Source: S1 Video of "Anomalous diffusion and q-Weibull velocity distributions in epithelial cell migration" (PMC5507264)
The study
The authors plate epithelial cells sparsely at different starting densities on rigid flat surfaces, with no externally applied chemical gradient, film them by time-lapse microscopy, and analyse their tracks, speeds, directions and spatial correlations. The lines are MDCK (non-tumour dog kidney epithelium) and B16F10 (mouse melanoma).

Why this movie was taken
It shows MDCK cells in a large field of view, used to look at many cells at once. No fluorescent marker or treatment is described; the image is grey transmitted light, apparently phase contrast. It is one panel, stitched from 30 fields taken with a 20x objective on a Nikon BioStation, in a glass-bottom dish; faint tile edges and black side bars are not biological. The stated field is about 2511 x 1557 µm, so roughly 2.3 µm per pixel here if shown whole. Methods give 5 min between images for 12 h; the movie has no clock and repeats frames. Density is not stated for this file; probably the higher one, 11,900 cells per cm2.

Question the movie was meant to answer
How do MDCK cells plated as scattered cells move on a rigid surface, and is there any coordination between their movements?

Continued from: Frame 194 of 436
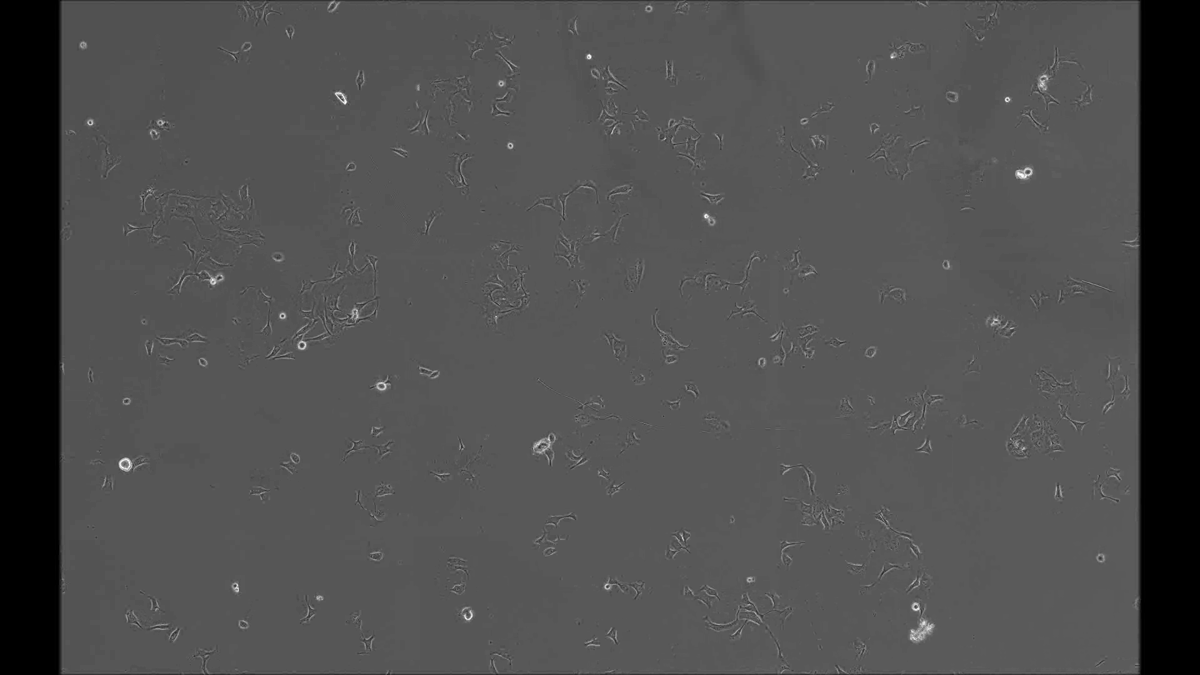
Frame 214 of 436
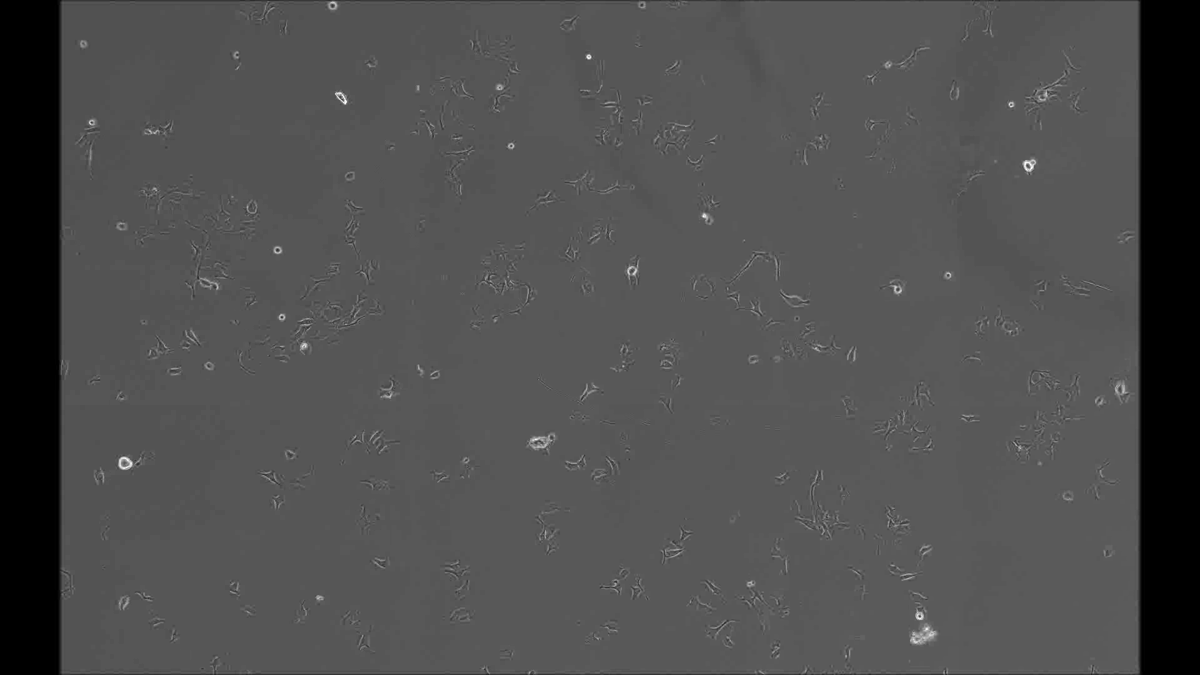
The MDCK groups exchange links again, losing some and gaining others. The many-armed group near the bottom separates into short pieces before mid-interval, while the upper bridge gains reach: its hooked chain captures a crescent-shaped cell, then holds it by a long, taut strand. This suggests protrusion followed by adhesion under tension, although E-cadherin and force are not visible. The left network stays joined for most of the interval as its cells become very flat; it is barely visible at the end because the image loses detail, so I cannot say that it opens.

Rounding again has several outcomes. An elongated central cell rounds up between thin processes that stay in place, as in mitotic entry or strong retraction. Another rounds against a curved flat cell and stays bright, while the lobed pair to its lower right flattens. The bright mass at upper right becomes one compact sphere, then grows small lobes again, so lobing alone is weak evidence for division. Groups still show no shared direction.

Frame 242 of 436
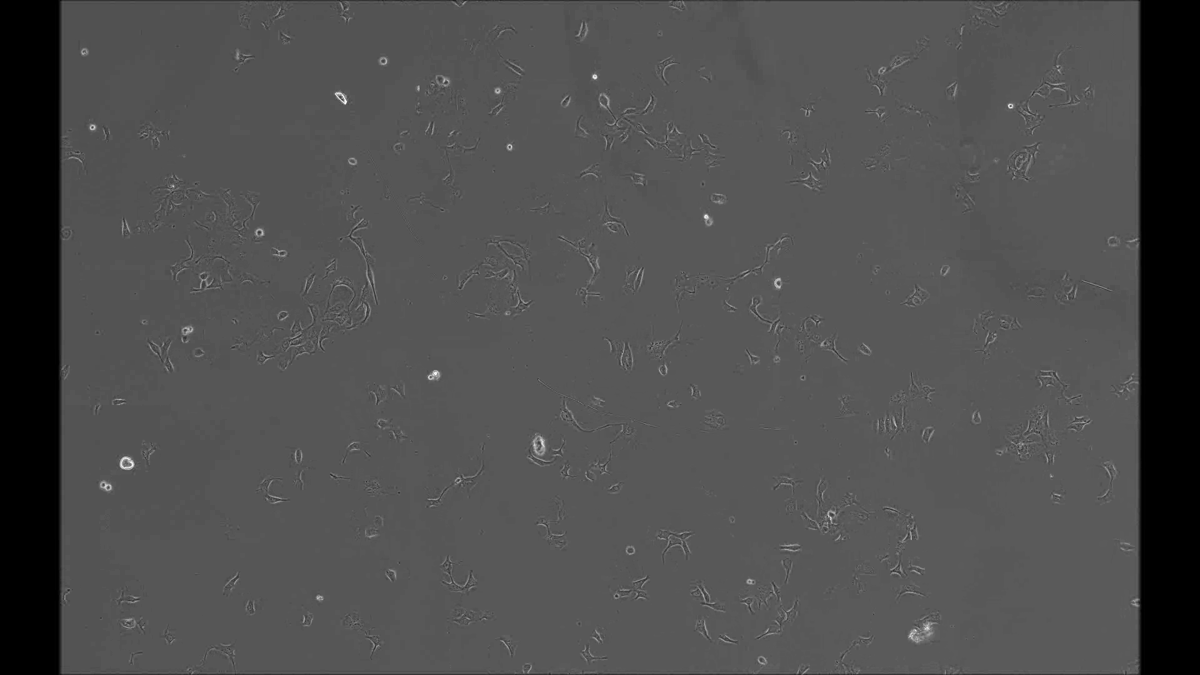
The MDCK cells divide at several sites while they keep exchanging thin links for broader contacts. A rounded cell at the right edge becomes a clear doublet, then dims into low outlines within about 15 min, the order expected for cytokinesis and respreading. Within the group below the bridge, and again near the top, a flat cell rounds early, stays spherical for about 20 min or longer and becomes a doublet that is losing brightness by the end. A cell at far left rounds later and is a doublet only at the end, so its outcome is open.

The long, taut strand of the upper bridge gives way early, its chain breaking into shorter pieces, and one cell there later rounds up brightly. Two neighbouring groups near the top instead join into a continuous chain, and the hooked band on the left gains long cells lying side by side along its outer edge. This fits protrusion and E-cadherin capture, with shared load favouring broad contacts, although neither adhesion nor force is visible.

The bright body at upper right flattens by mid-interval into a patch of several thin outlines, so the rounded cells that formed it were alive and have respread. Groups still share no direction.

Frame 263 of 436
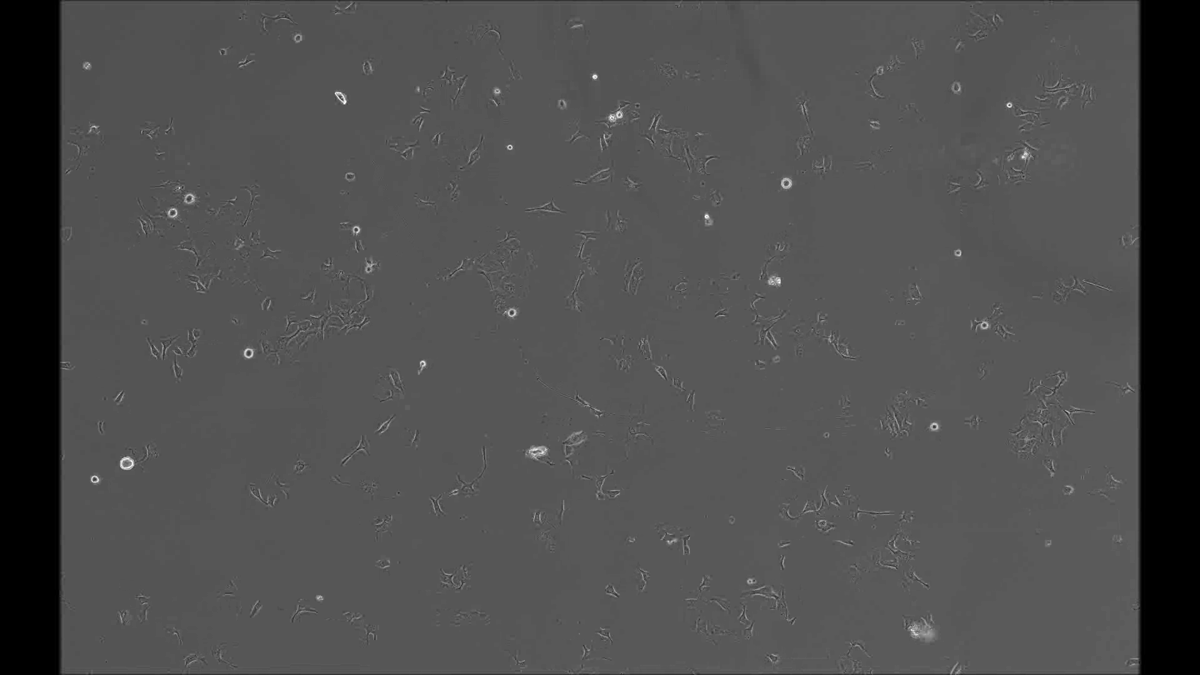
Several MDCK cells round up over the same interval, and some go on to divide. At the left end of the top chain, a cell rounds early, stays a bright sphere for most of the interval, then becomes two bright bodies side by side, the order expected for mitotic rounding and cytokinesis. One of the long cells on the outer edge of the hooked band shortens early into a bright body, still joined by a thin process, and becomes a doublet late, so mitosis rather than simple loss shortens that edge. Other cells round within the left groups and at the lower edge of the central arc, and their outcomes are open. The far-left doublet merges back into one small sphere, which suggests that its furrow regressed and cytokinesis failed, although two overlapping daughters are possible.

A long strand near the central clump parts as the cell at one end contracts. The upper bridge's thin chain only fades as its cells flatten and image detail drops, so a break is not shown. The hooked band keeps its dense core, again suggesting that many E-cadherin contacts share load. Below the bridge, a few cells fall into a short file, so alignment remains local.

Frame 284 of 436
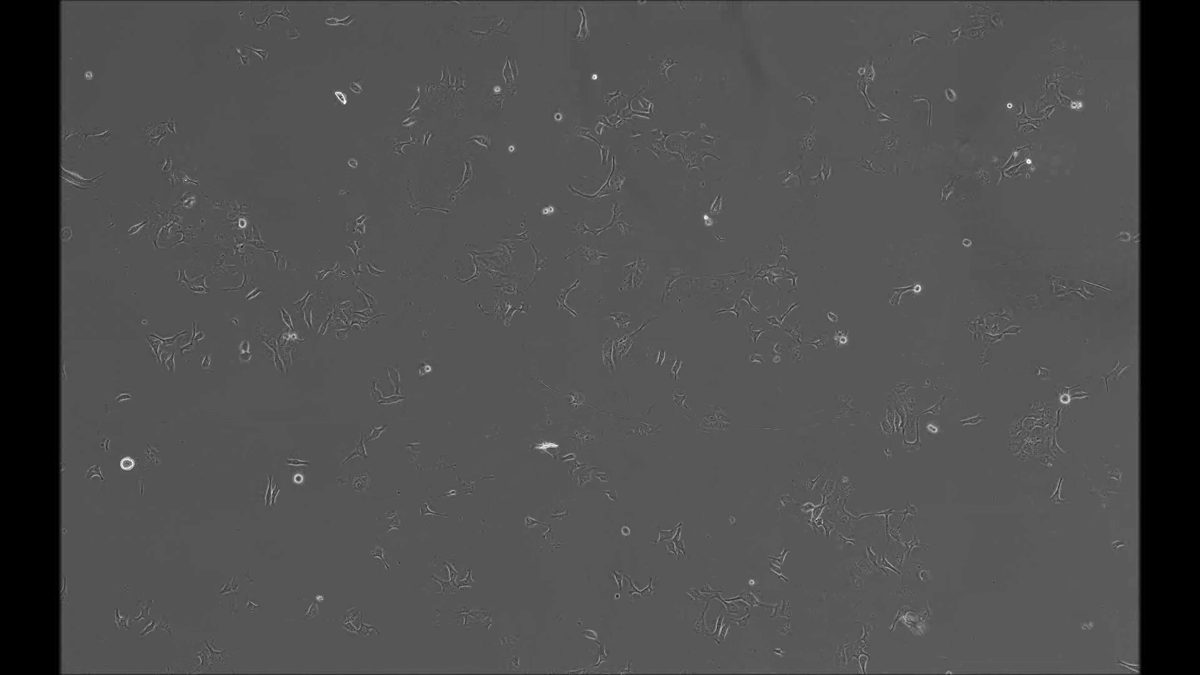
Division is now clearly adding MDCK cells, so groups can grow by proliferation as well as capture. Below the central arc, a rounded cell becomes a doublet by mid-interval, then flattens among its neighbours; another beside the hooked band elongates, pinches into two lobes and dims. An isolated, elongated flat cell follows the sequence from its start: it rounds up within about 5 min, stays spherical for about 15–20 min, lengthens and becomes two bodies. This is mitotic rounding followed by cytokinesis, probably with actomyosin tightening first the cortex, then the cleavage furrow. The top-chain doublet also flattens early into low outlines, as respreading daughters would. The far-left sphere that had been a doublet instead spreads into one flat cell, consistent with failed cytokinesis. Chromosomes are not visible, and several overlapping divisions do not prove synchrony.

The hooked band loosens late into a fan of separate long cells while one member rounds and becomes a doublet, so its dense core was less secure than I suggested. The central arc opens around a gap. Groups still show no shared direction.

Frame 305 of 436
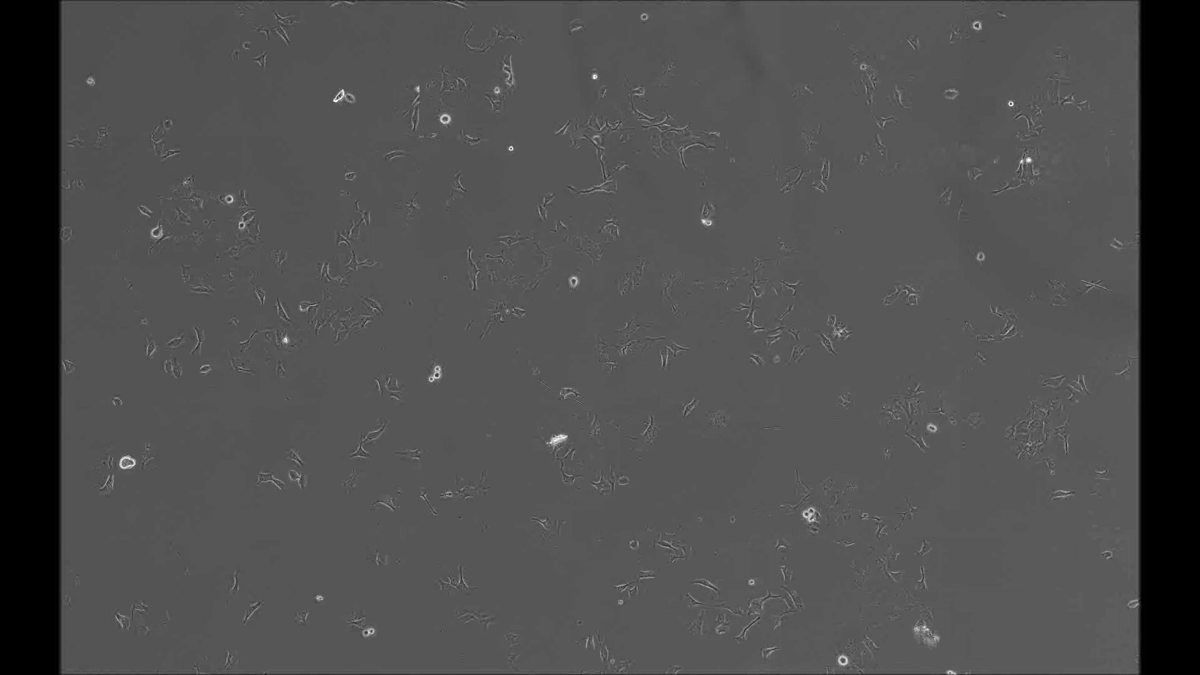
The MDCK cells are finishing one set of divisions as others begin, so proliferation continues without yet closing the bare gaps. The isolated doublet in the open space below the upper groups loses its brightness early, then leaves small, low outlines side by side, as daughters re-forming integrin adhesions would. Two long-rounded cells, one at lower left and one near the right edge, also become doublets and flatten. Another, near the bottom, rounds early, stays spherical and becomes two bodies only at the end. A cell near the top left rounds early but stays single, so its outcome is open. Left of centre, a flat cell stretched between two small rounded bodies itself rounds up, which makes a row of three. This is rounding within a small aggregate rather than a threefold division, and whether it is mitotic is open.

The upper groups draw into one chain and connect to the arc below, probably through protrusion and E-cadherin capture. Meanwhile, the thin arc to their left breaks up early and the lower-right branched group scatters. No direction is shared; daughters add neighbours without yet stabilising groups.

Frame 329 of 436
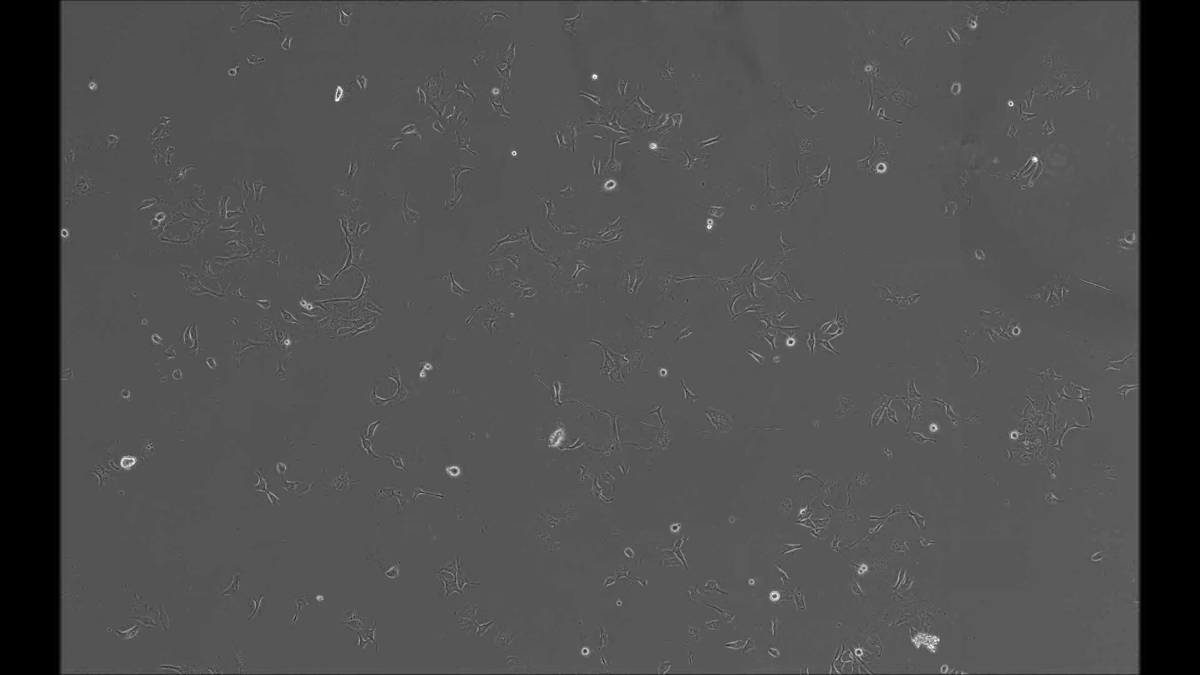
Division keeps adding MDCK cells while groups join by long single-file links. The rounded cell below the upper groups gives a complete sequence: it stays spherical, becomes a doublet by mid-interval, then dims into two low outlines, as expected for cytokinesis and respreading daughters. Below the central chain, a low, elongated cell rounds up abruptly and stays bright. It is newly detached or entering mitosis. Others round at scattered sites, without obvious synchrony.

Around the central clump, cells gradually join the neighbouring arc through thin strands enclosing a bare gap. The right-of-centre group also draws out a long strand by mid-interval, and the hooked band connects to cells above. Protrusion followed by E-cadherin capture probably builds these links. Meanwhile, the upper chain breaks into separate cells, and the lower-right open ring comes apart as one of its members rounds into a large sphere, so cell rounding itself can cut a chain. The total is still exchange rather than growth toward a sheet. In the three-body row left of centre, the middle cell flattens again between the two small round bodies, so it had rounded and reattached without dividing.

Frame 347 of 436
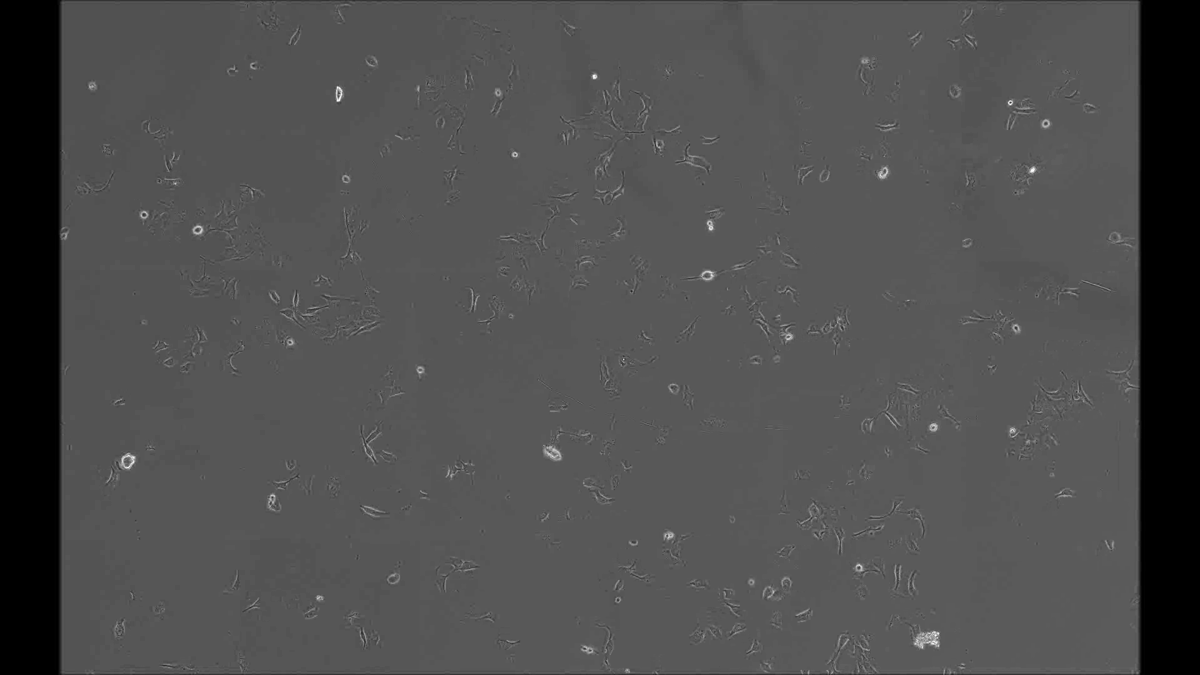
Division now runs to completion at several separate sites, so proliferation keeps adding MDCK cells even where no group protects them. Below the upper chain, the cell that rounded in the previous interval becomes a doublet early, then flattens into low outlines near the group above; from rounding to doublet takes about 35 min, as expected for mitosis. The rounded cell to the left of the central clump also becomes a doublet and flattens into low outlines. The one near the bottom turns lobed, then paired, and its two bodies broaden into flat rings, as expected when daughters rebuild integrin adhesions after cytokinesis. A fourth, beside the small group below centre, is lobed late, so it remains a candidate.

In the long strand of the right-of-centre group, one cell rounds abruptly by mid-interval yet keeps thin processes on both sides. This is probably mitotic rounding with retraction fibres or junctional tethers retained; its division is not yet seen.

Around the central clump, the ring breaks up by mid-interval, so the links I described last time were temporary. The hooked band's link to the cells above thins to a faint strand, but the band retains a dense core of roughly aligned long cells. No field-wide direction appears.

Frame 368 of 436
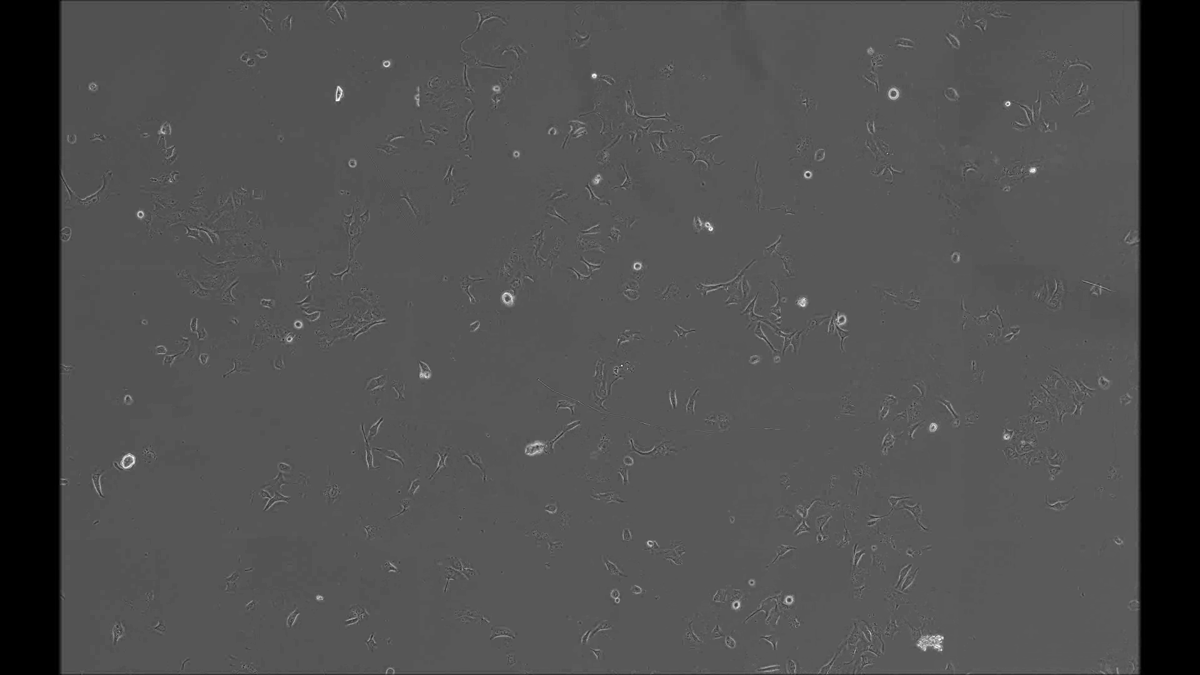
The tethered MDCK cell in the right-of-centre strand completes division without leaving its group, so proliferation can feed directly into a chain. It stays spherical, becomes a doublet by mid-interval, then flattens quickly into long cells lying along the strand. Its retained processes probably guided respreading along old adhesions, as retraction fibres do in other epithelial cells [PMC7614879], and the strand now runs beside the branched group below, almost joining it. A rounded cell in the left groups also becomes a doublet and loses its brightness, as respreading daughters would. Near the bottom, an existing doublet opens into two small flat cells that part, so those daughters separate rather than stay joined.

Rounding is not always so orderly. Just right of the branched group, a cell rounds abruptly, shrinks to a very bright sphere and turns lumpy without resolved daughters; blebbing and early death are as likely as division. At the end, a broad, very flat cell at the lower edge of the central group becomes a large sphere within about 5 min.

The central clump shifts and becomes joined to a long, thin process, suggesting living cells within or attached to it. The hooked band holds its place while its inner cells flatten to faint outlines, and no field-wide direction appears.

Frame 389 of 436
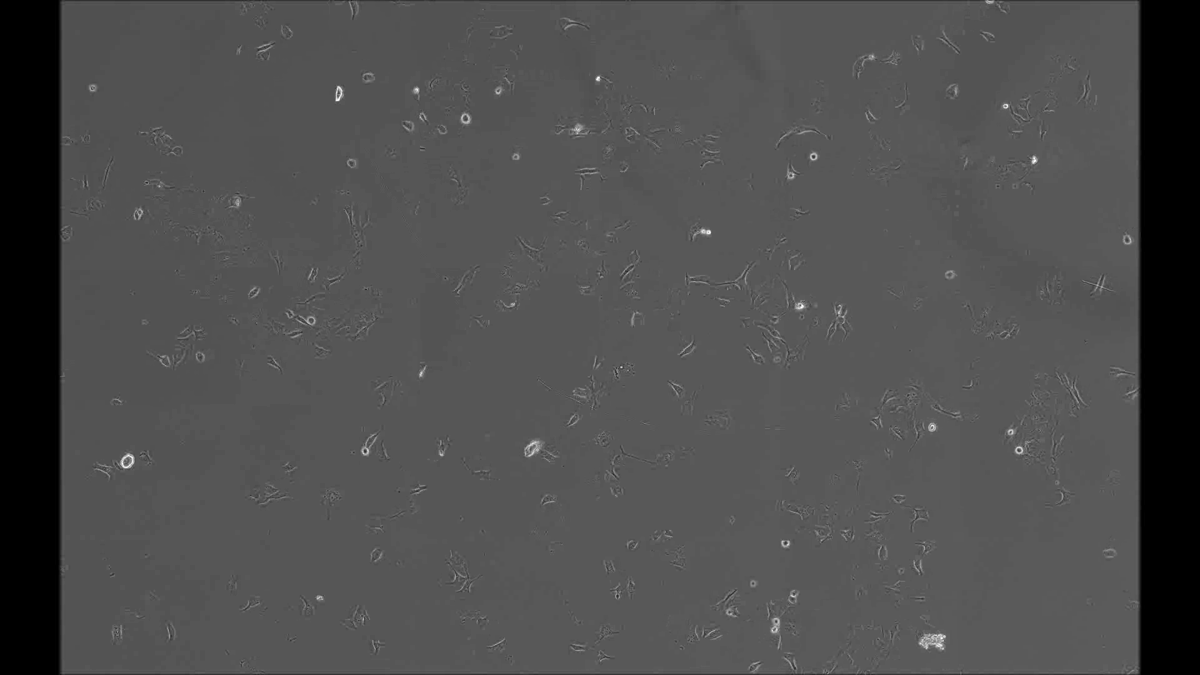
Several MDCK cells pass between the flat, crawling state and the rounded state, and division continues without visibly strengthening the groups. Right of the loose central group, an isolated sphere becomes a doublet early, then dims into low outlines, as expected for cytokinesis and daughters respreading. A larger sphere at that group's lower edge stays bright for about an hour, then flattens abruptly into a broad, irregular patch. Integrin adhesions have probably re-formed, but daughters cannot be counted, so division is unproven.

The opposite change occurs in the upper chain: a long, thin cell shortens from mid-interval and is a bright sphere by the end, consistent with adhesion release and cortical tightening at mitotic entry. Near the bottom, another rounded cell becomes a doublet late, with thin processes remaining.

The central group stays loosely joined until mid-interval. After that its cells are so flat, and the image so short of detail, that the apparent gaps do not show dispersal. The left groups are likewise broad, faint patches with few sharp edges, as when cells in an epithelial island spread and thin. The long right-of-centre strand survives, so thin links do not always fail quickly. Groups still share no evident direction.

